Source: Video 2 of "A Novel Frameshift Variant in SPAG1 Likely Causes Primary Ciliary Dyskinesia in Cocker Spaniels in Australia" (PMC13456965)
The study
The authors look for the genetic basis of PCD, a disease of motile cilia, in a Cocker Spaniel family. Three female littermates had chronic rhinitis/bronchitis from day three of life that resisted standard treatment. Their cilia were examined by electron microscopy and high-speed video microscopy, and the family's genomes were sequenced.

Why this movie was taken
It is part of the ciliary function testing of bronchial and nasal mucosal cell samples. The set has four videos: one normal reference and one from each of the three littermates (80439, 80440, 80445). By file order this should be littermate 80439, but the file caption does not say so and the match is unsure. It is also not stated whether this sample is nasal or bronchial. Single greyscale panel; no fluorescent marker or stain is mentioned. Scale bar 10 µm. No clock is printed and the frame rate is not given.

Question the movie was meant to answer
Do the cilia in this sample move, and if so, how fast, in what manner and over how much of the field?

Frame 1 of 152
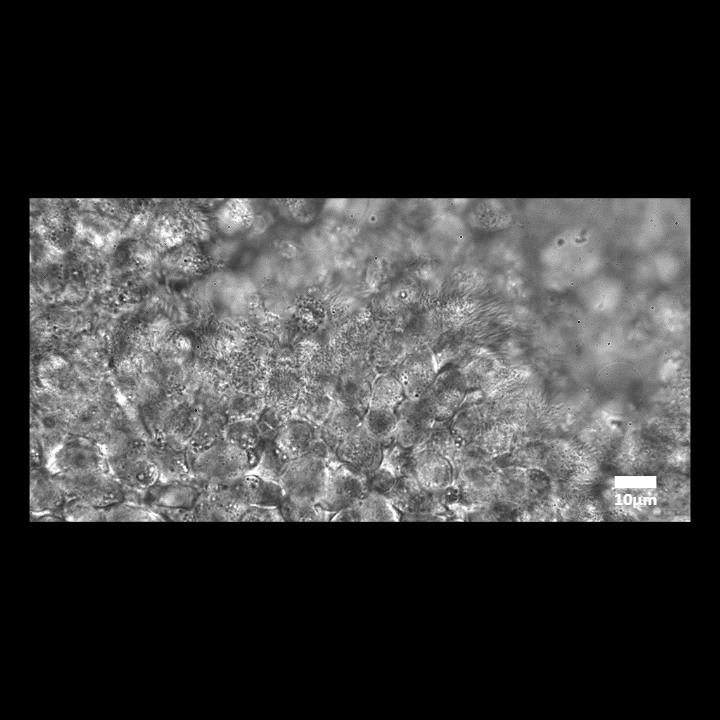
This is a piece of airway lining from a Cocker Spaniel with suspected PCD: a sheet of epithelial cells whose multiciliated members each carry a dense brush of motile cilia. In healthy airways, dynein arms on the ciliary microtubule doublets use ATP to slide neighbouring doublets. Links and the central apparatus turn that sliding into bending, and neighbouring cilia beat in coordinated waves, typically several to more than ten times per second, to carry mucus and trapped bacteria out. If the beat fails, mucus stays put, which would fit rhinitis and bronchitis from the first days of life.

The epithelium still holds together as a sheet of cells about 10 µm across, although many in its lower part look rounded, with bright gaps between them, so some may have loosened during sampling or inflammation. Cilia are clearly present: they fan out as fine hairs along the free edge facing the fluid, and the dense stippling over the central cells is probably the same carpet viewed nearly end-on. Wholesale loss of cilia therefore cannot explain disease in this sample, although ultrastructural defects lie below the resolution of this unstained, transmitted-light view. One frame cannot separate beating from stillness, and even the soft parts of the fringe may simply be out of focus. The coming frames test whether these cilia bend, how widely, and whether they do so together.

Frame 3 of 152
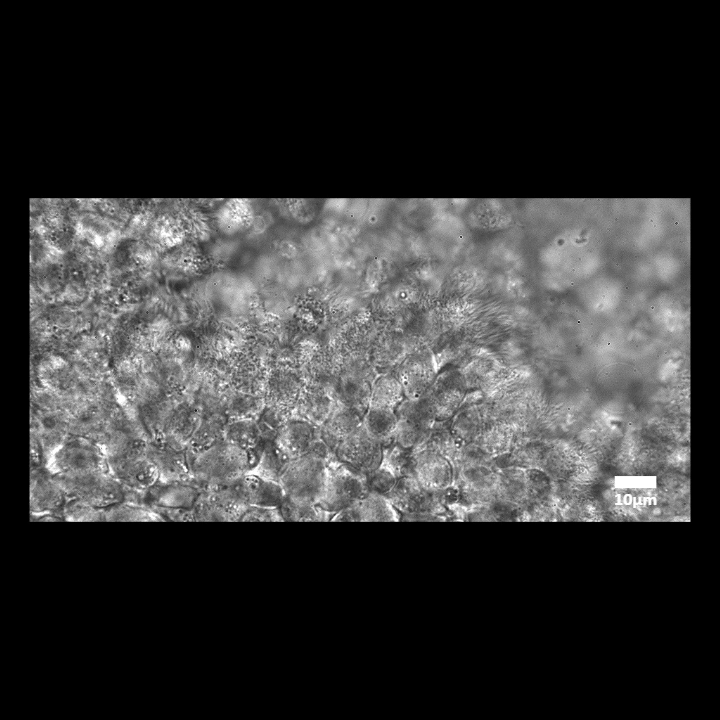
Most cilia hold still over these three frames: the fine hairs along the free edge keep the same tilt and spacing, and the cell borders beneath stay put. The exception is the stippled crest of the central patch and one small tuft near the free edge, whose fine pattern changes about twice as much as the still fringe does. The displacement is roughly a tenth of a micrometre, far short of a visible stroke.

This is a first hint that most axonemes are not bending while a few cells may be creeping. It is weak because the frame rate is unknown, and two frame intervals may cover only a small part of one beat. Even so, an actively beating field would normally hold cilia at many different phases, so some should be caught mid-stroke with a visible shift. In the normal reference recording the ciliary fringe moves more than a tenth of a micrometre in each single frame, although it is not stated that the two share a frame rate. Longer gaps should show whether the crest is really moving or only flickering.

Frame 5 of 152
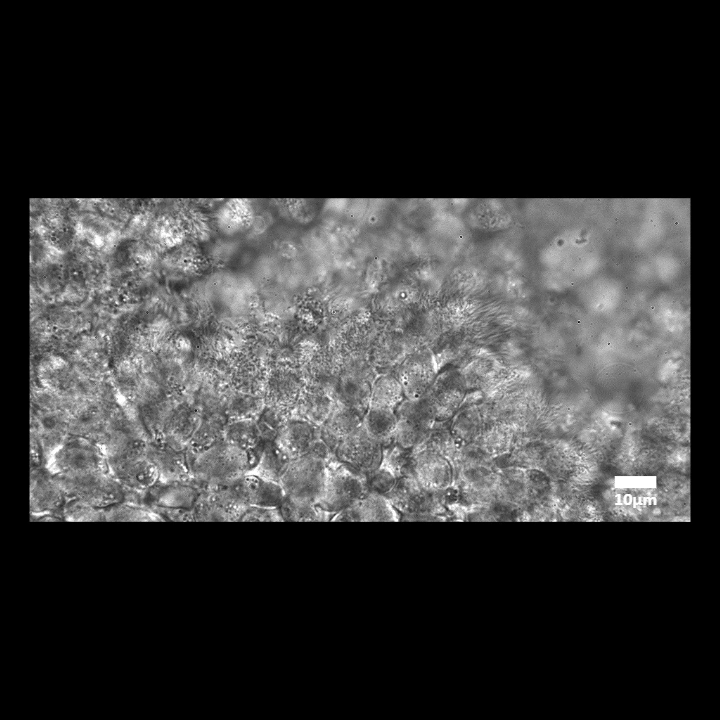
The cilia still show no full stroke. Across this interval the hairs along the free edge keep their tilt and curvature, and the cells of the lower sheet hold as still as the background. The crest of the central patch and the small tuft near the free edge are again different: their fine pattern keeps changing at two to three times the level of the still fringe. No bend can be followed along a single cilium, and no wave passes from cell to cell.

The change falls in the same few places as before, which argues against random camera noise and for slow local movement of cilia or of material lying on them. Most separate ciliated patches remain quiet together, so still or barely moving axonemes are the rule and the moving crest the exception. Dynein failure could probably produce the stillness, but so could cell injury or ATP loss, and stillness alone cannot tell them apart. With only five frames and an unknown frame rate, the nature of the crest movement stays open.

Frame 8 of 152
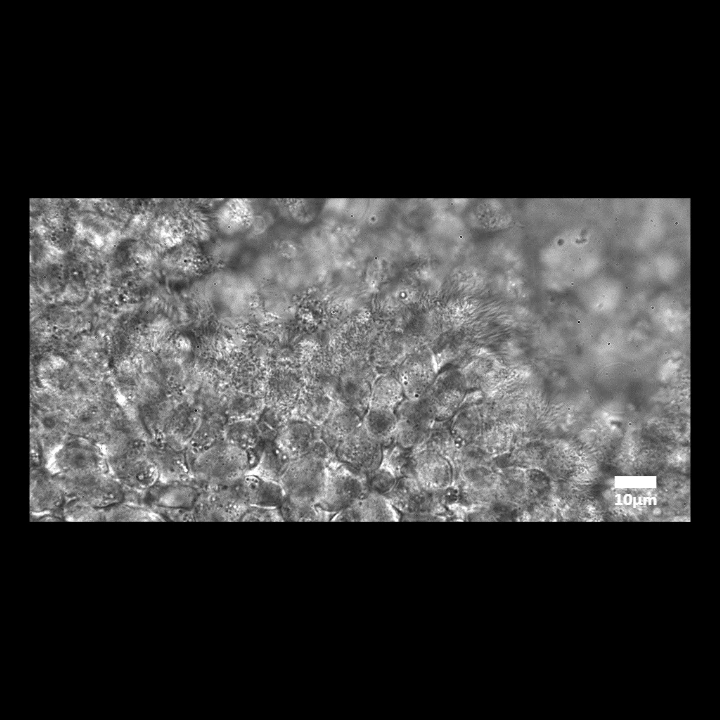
Most cilia still make no visible stroke, and the hairs in focus along the free edge keep their tilt. The crest of the central patch continues to shift slowly, with its pattern changing about three times as much as the still fringe, and the small tuft near the free edge does the same. The movement remains confined to these patches, so the lining already looks divided between many still cells and a few slowly moving ones.

The rest of the epithelium is still: cell borders hold, and the small granules or vesicles inside the cells stay where they were. This limits the reading. Small particles free in cytoplasm or fluid usually jitter by thermal motion, so their steadiness may mean that little time has passed, although granules held in the cytoskeleton would also stay put. The interval therefore fits immotile axonemes over most of the tissue. It cannot yet say whether the crest cilia drive their own movement, or separate a dynein defect from ATP loss in the quiet cells.

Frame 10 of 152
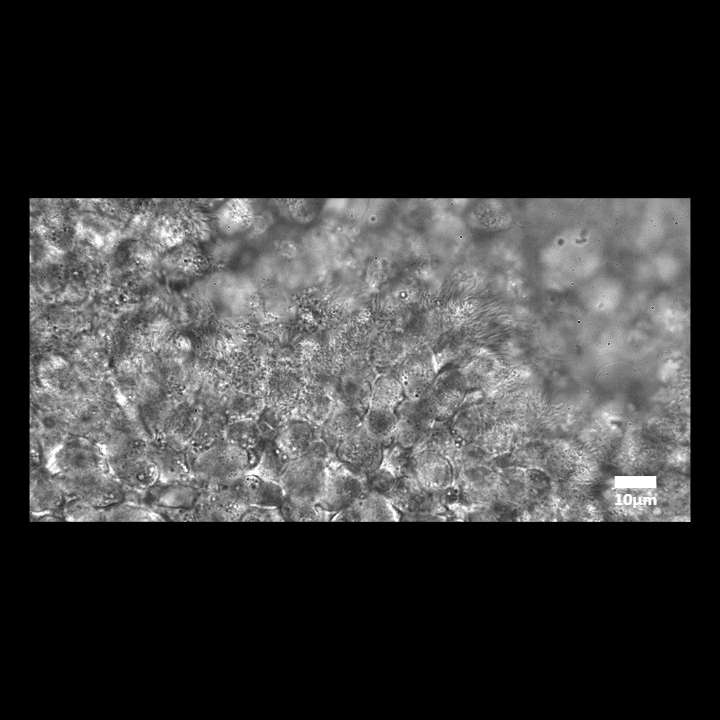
Most of the cilia again make no visible stroke. The hairs in focus along the free edge keep their tilt, and the cell borders and granules beneath have not moved. The crest of the central patch keeps creeping: one dark streak in it has now shifted by about half a micrometre since the first frame, while the carpet farther down the patch holds its grain.

Stillness over ten frames across most patches fits axonemes that are not bending there. In healthy airway, neighbouring cells usually beat slightly out of phase, so even a short clip tends to catch many cilia sweeping. The crest shows that this is not true of every cell. Its steady creep could be the slow part of a weak ciliary stroke, or loose mucus sliding over the tips. The granules are still equally steady, so the elapsed time may be very short. For the quiet cells the cause remains open: a motor defect or energy loss in damaged cells would look alike here.

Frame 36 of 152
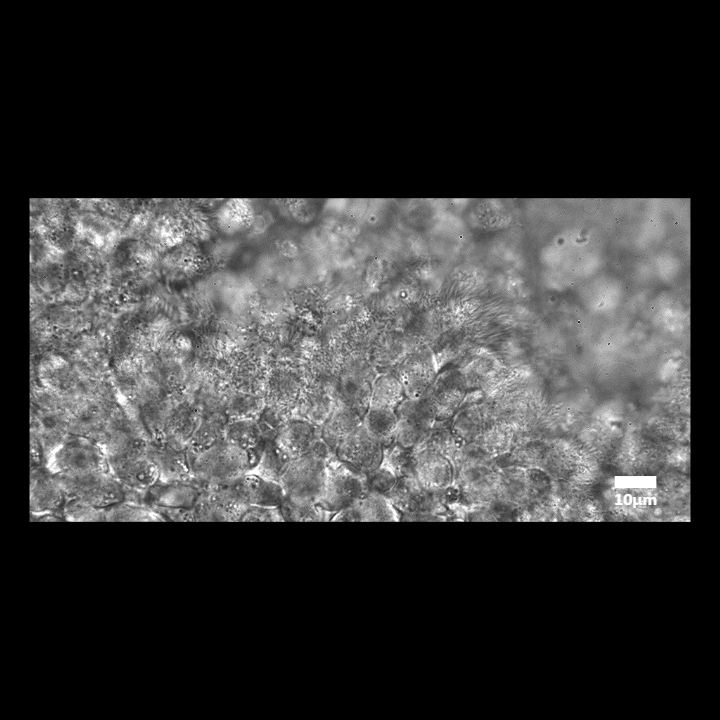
A minority of patches clearly move over this longer gap, while most of the lining stays still. In the crest of the central patch, cilia or material on them shift by about a micrometre. The small tuft near the free edge rearranges, as do a tuft below the crest and several small spots in the lower sheet. Together these changes involve about 7% of the view. The in-focus hairs of the free edge and most cells of the lower sheet match their earlier positions.

In the normal reference recording, parts of the fringe repeat about every 75–80 frames, so if the frame rates match, this gap covers only about a third of a healthy beat. Even a third of a beat should move a healthy cilium several times farther than this, so widespread normal beating looks unlikely. The whole preparation also rocks by up to about half a micrometre, roughly every eight to ten frames. Still cells and cilia in separate regions move together, so this is probably vibration of the mount or stage and not ciliary work. Small, slow local movement beside immotile neighbours would fit weak residual beating, but passively dragged mucus remains possible.

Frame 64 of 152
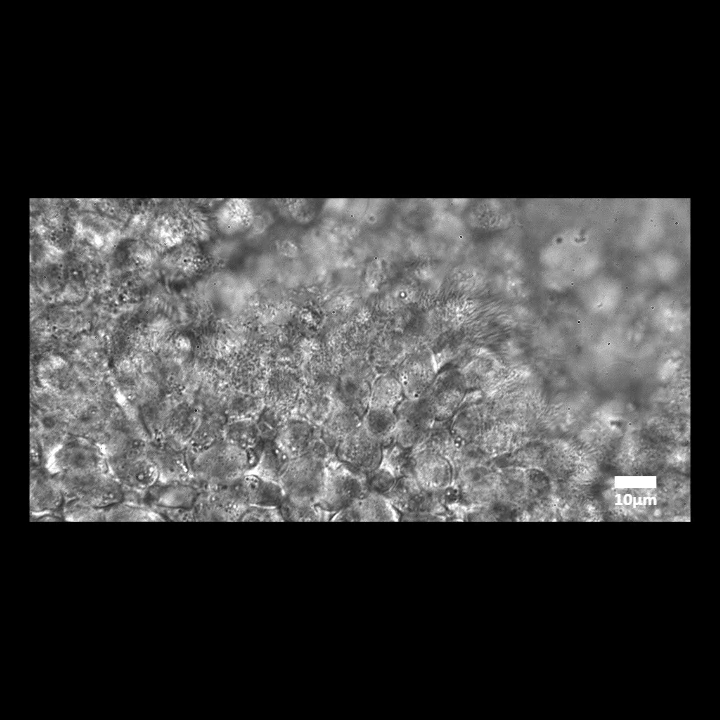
The moving patches keep changing while most of the tissue returns the same picture. The crest of the central patch is still rearranging, and a group of cilia just below it switches position at about frames 50–65. A spot in the lower sheet shifts over roughly the same time, and a blurred rounded structure above the crest begins a slow sideways shift at about frame 45. The in-focus hairs of the free edge keep their lean throughout, so their axonemes still appear immotile or nearly so.

These patches do not move together. Each starts at its own time, which fits separate cells acting independently, without the coordinated wave that clears mucus. The shared vibration also reaches its largest size here, about 0.9 µm and roughly every nine frames. Because it carries still cells and cilia in separate regions alike, it should not be counted as a beat. Cell borders and granules otherwise hold, so the epithelium shows no sign of breaking up. Sustained, full-amplitude beating across the tissue remains hard to reconcile with these frames.

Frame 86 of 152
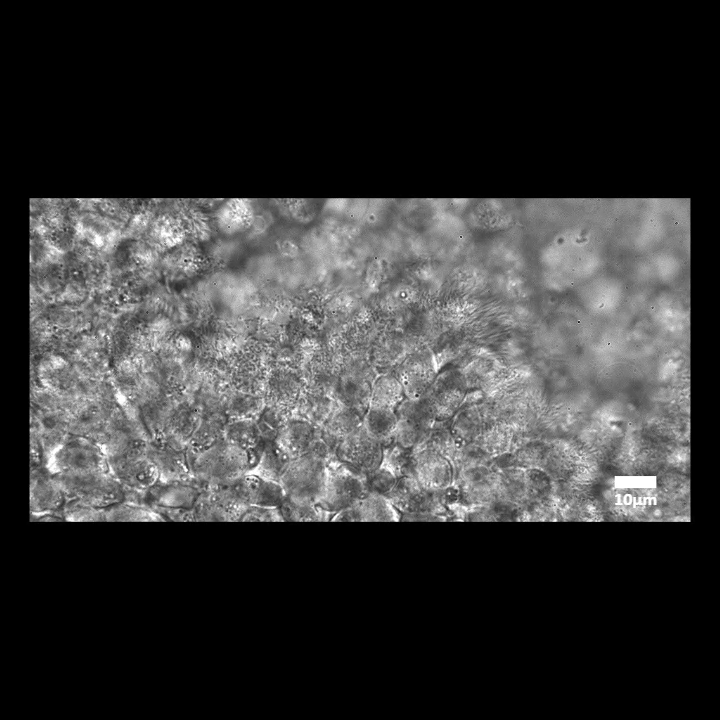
Two kinds of local movement now suggest that a few cilia can still bend. The small tuft near the free edge has come back almost exactly to its arrangement in the first frame, after holding a different one in between, so it has completed an out-and-back cycle in about 85–90 frames. Farther back in the sheet, a structure among the cells starts to swing at about frame 78 and has moved one to two micrometres by now, while features on either side of it stay put. The crest keeps shifting, and one streak there reverses direction and moves about two micrometres. Most of the free-edge hairs still keep their lean.

The fluid offers a separate, weaker clue. Beating cilia normally drive a current that sweeps loose material past the surface, yet the specks beside the free edge have moved less than about 0.2 µm since the start. That fits a lining producing little or no flow, although they may be stuck to the glass.

A return to the starting arrangement is hard to explain by mucus sliding one way. Slow, weak beating in scattered cells is probable, and the surrounding stillness could still reflect a motor defect or damage.

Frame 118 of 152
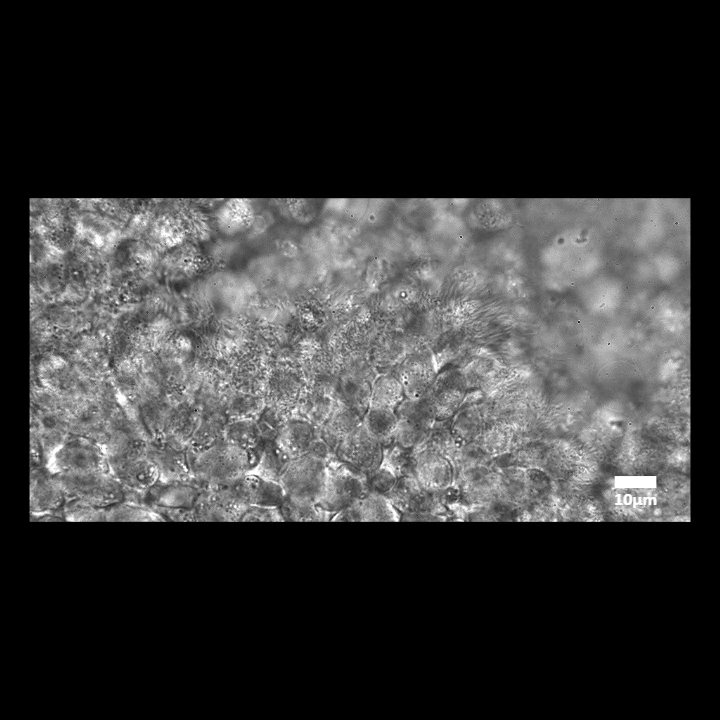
The tissue remains a mixture of still and slowly moving cilia. The structure farther back in the sheet completes its swing by about frame 95, having moved two to three micrometres in all, and then holds its new position. The tuft near the free edge leaves its starting arrangement a second time, repeating the sequence it followed about 88 frames earlier. The group just below the crest also switches back at about frames 100–112. The in-focus free-edge hairs and most of the carpet below the crest keep their pattern.

The repeated sequence makes chance rearrangement unlikely and supports active but slow bending in these few cells. The view does not resolve a stroke shape, so a circling beat, which occurs in some PCD with central-apparatus or radial-spoke defects, cannot be assigned or ruled out in the moving patches. In other PCD cases, outer-arm mutations often leave cilia mostly immotile or with residual movement, and loss of both arm sets leaves them immotile (PMC10527713). Mostly still cilia with weak exceptions could fit the first group, but this movie cannot identify the missing part. Nearby fluid particles hold their places, so there is still no sign of flow.

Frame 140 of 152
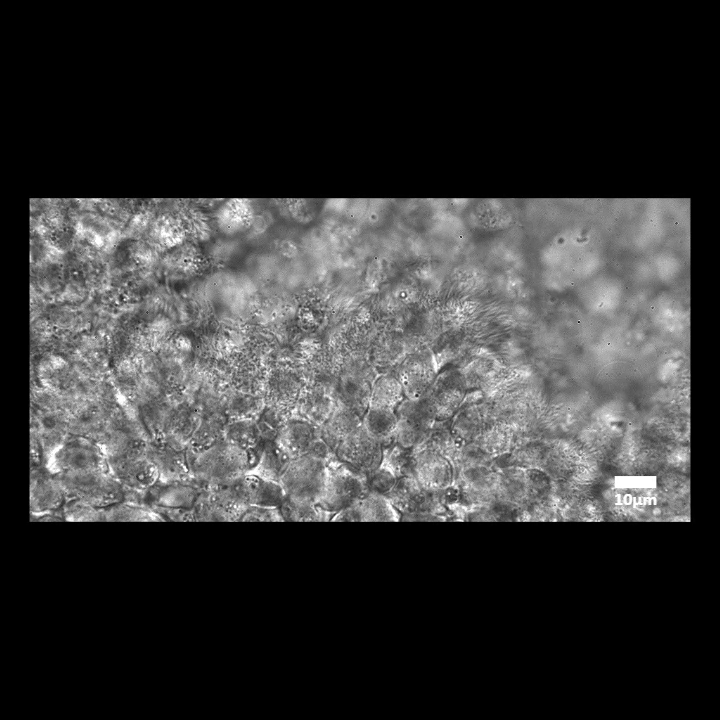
The scattered movement continues, and two of the patches now return quickly. A spot in the lower sheet, which earlier shifted over some 40 frames and then held, moves back within about 10–15 frames from about frame 118. The blurred rounded structure above the crest also starts back, at about frame 125, after a much slower outward shift. A slow phase, a pause and a faster return resemble the unequal forward and recovery phases of a ciliary stroke, although the direction of pushing cannot be seen. Most free-edge hairs still keep their lean.

The spread of movement is now the useful clue. Moving cells lie scattered among still ones, and each follows its own timing. In other airway samples, cell damage, infection or inflammation can cause secondary dyskinesia (PMC7700393), so a patchy picture does not by itself point to an inherited fault. Neither does it rule one out, because some PCD cilia keep residual movement. If the moving patches are beating actively, at least those cells still have ATP and some working motors, which makes complete energy loss across the whole sample less likely. Defocused areas are harder to judge.

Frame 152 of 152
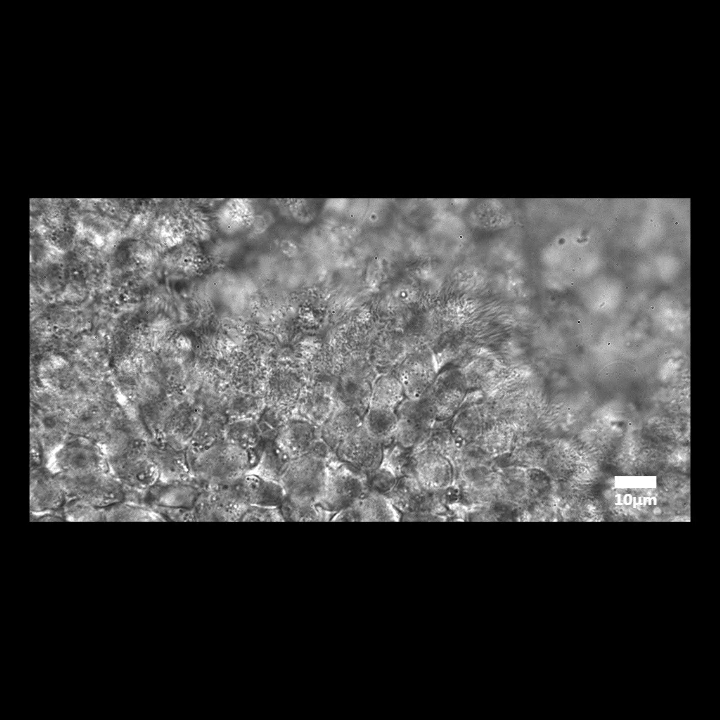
The cilia finish as a mostly still field with a few slowly moving patches. The structure farther back in the sheet, displaced since about frame 95, starts to swing back after about frame 140, and the tuft near the free edge again approaches its starting arrangement. The crest keeps shifting. The free-edge hairs in focus and most of the lower sheet hold their places, as they have throughout.

The movie's answer is therefore weak, slow and uncoordinated local movement, clear over about 9% of the view, with no visible stroke over most of the ciliated tissue. Three small patches repeat, at roughly 75, 88 and 107 frames. Most others make only one excursion, so no frequency in hertz can be given without the frame rate.

Axonemes that cannot bend properly, probably through failure of the dynein motors, would explain this. If the same holds in the living airway, mucus clearance would rely largely on coughing and sneezing, fitting the early, stubborn rhinitis and bronchitis. Injury or partial ATP loss could also leave some cells moving and others still. Electron microscopy, ATP reactivation and the littermates' samples could help separate them.

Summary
Multiciliated airway cells clear mucus when axonemal dyneins use ATP to bend their cilia in coordinated waves. Here the epithelium carries dense cilia throughout (frames 1–152), but most show no stroke: the in-focus free-edge hairs and most cells of the lower sheet hold their places. Elapsed time is unknown because the frame rate is not given.

A minority of patches move slowly, over about 9% of the view. The crest of the central patch creeps from the first frames and shifts by a micrometre or two. A small tuft near the free edge leaves its starting arrangement, regains it at about frame 86 and sets out again. A structure farther back in the sheet swings two to three micrometres at about frames 78–95 and starts back after about frame 140. Patches move at different times, with no wave between them.

The whole preparation also rocks by up to 0.9 µm, roughly every nine frames, most strongly at about frames 53–80. Still cells and cilia move together, so this is probably vibration of the mount or stage and not ciliary beating.

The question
Some cilia in this sample probably move, but weakly, slowly and in scattered patches; most in focus make no visible stroke. The normal reference looks quite different: its whole fringe sweeps at about 0.14 µm per frame, against typically 0.01–0.05 µm per frame in the moving crest here, although end-on views understate movement and a shared frame rate is not confirmed.

No frequency in hertz can be given. Three patches repeat at roughly 75, 88 and 107 frames, near the 75–80 frames of the normal fringe, so the failure may lie more in amplitude, coordination and the number of working cells than in cycle length. Most other patches make only one excursion or shift irregularly. No stroke shape is resolved, and the moving share of ciliated cells is uncertain because much of the field is defocused.

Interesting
First, residual movement argues against complete energy loss, if it is active. In other PCD, outer-arm mutations leave cilia mostly immotile or with residual movement (PMC10527713). Confidence that something moves is high; that it is active beating, moderate. ATP reactivation and a known frame rate would test this.

Second, the littermates differ in these short clips. One other video shows similar slow patches among still cilia; the other is almost entirely still, apart from a fluttering fringe on a separate cell cluster at its edge. If one inherited fault is shared, sampling, focus or cell condition may set how much movement remains. Repeated samples would test that.

Third, many cells in the lower sheet look rounded, with bright gaps between them. They may be loosening after sampling or inflammation, though optical section could contribute; confidence is moderate to low. Damage can cause secondary dyskinesia, and regrown air–liquid cultures help separate it from the primary disease (PMC7700393). Viability dye, ATP measurement and junction staining would add to this.

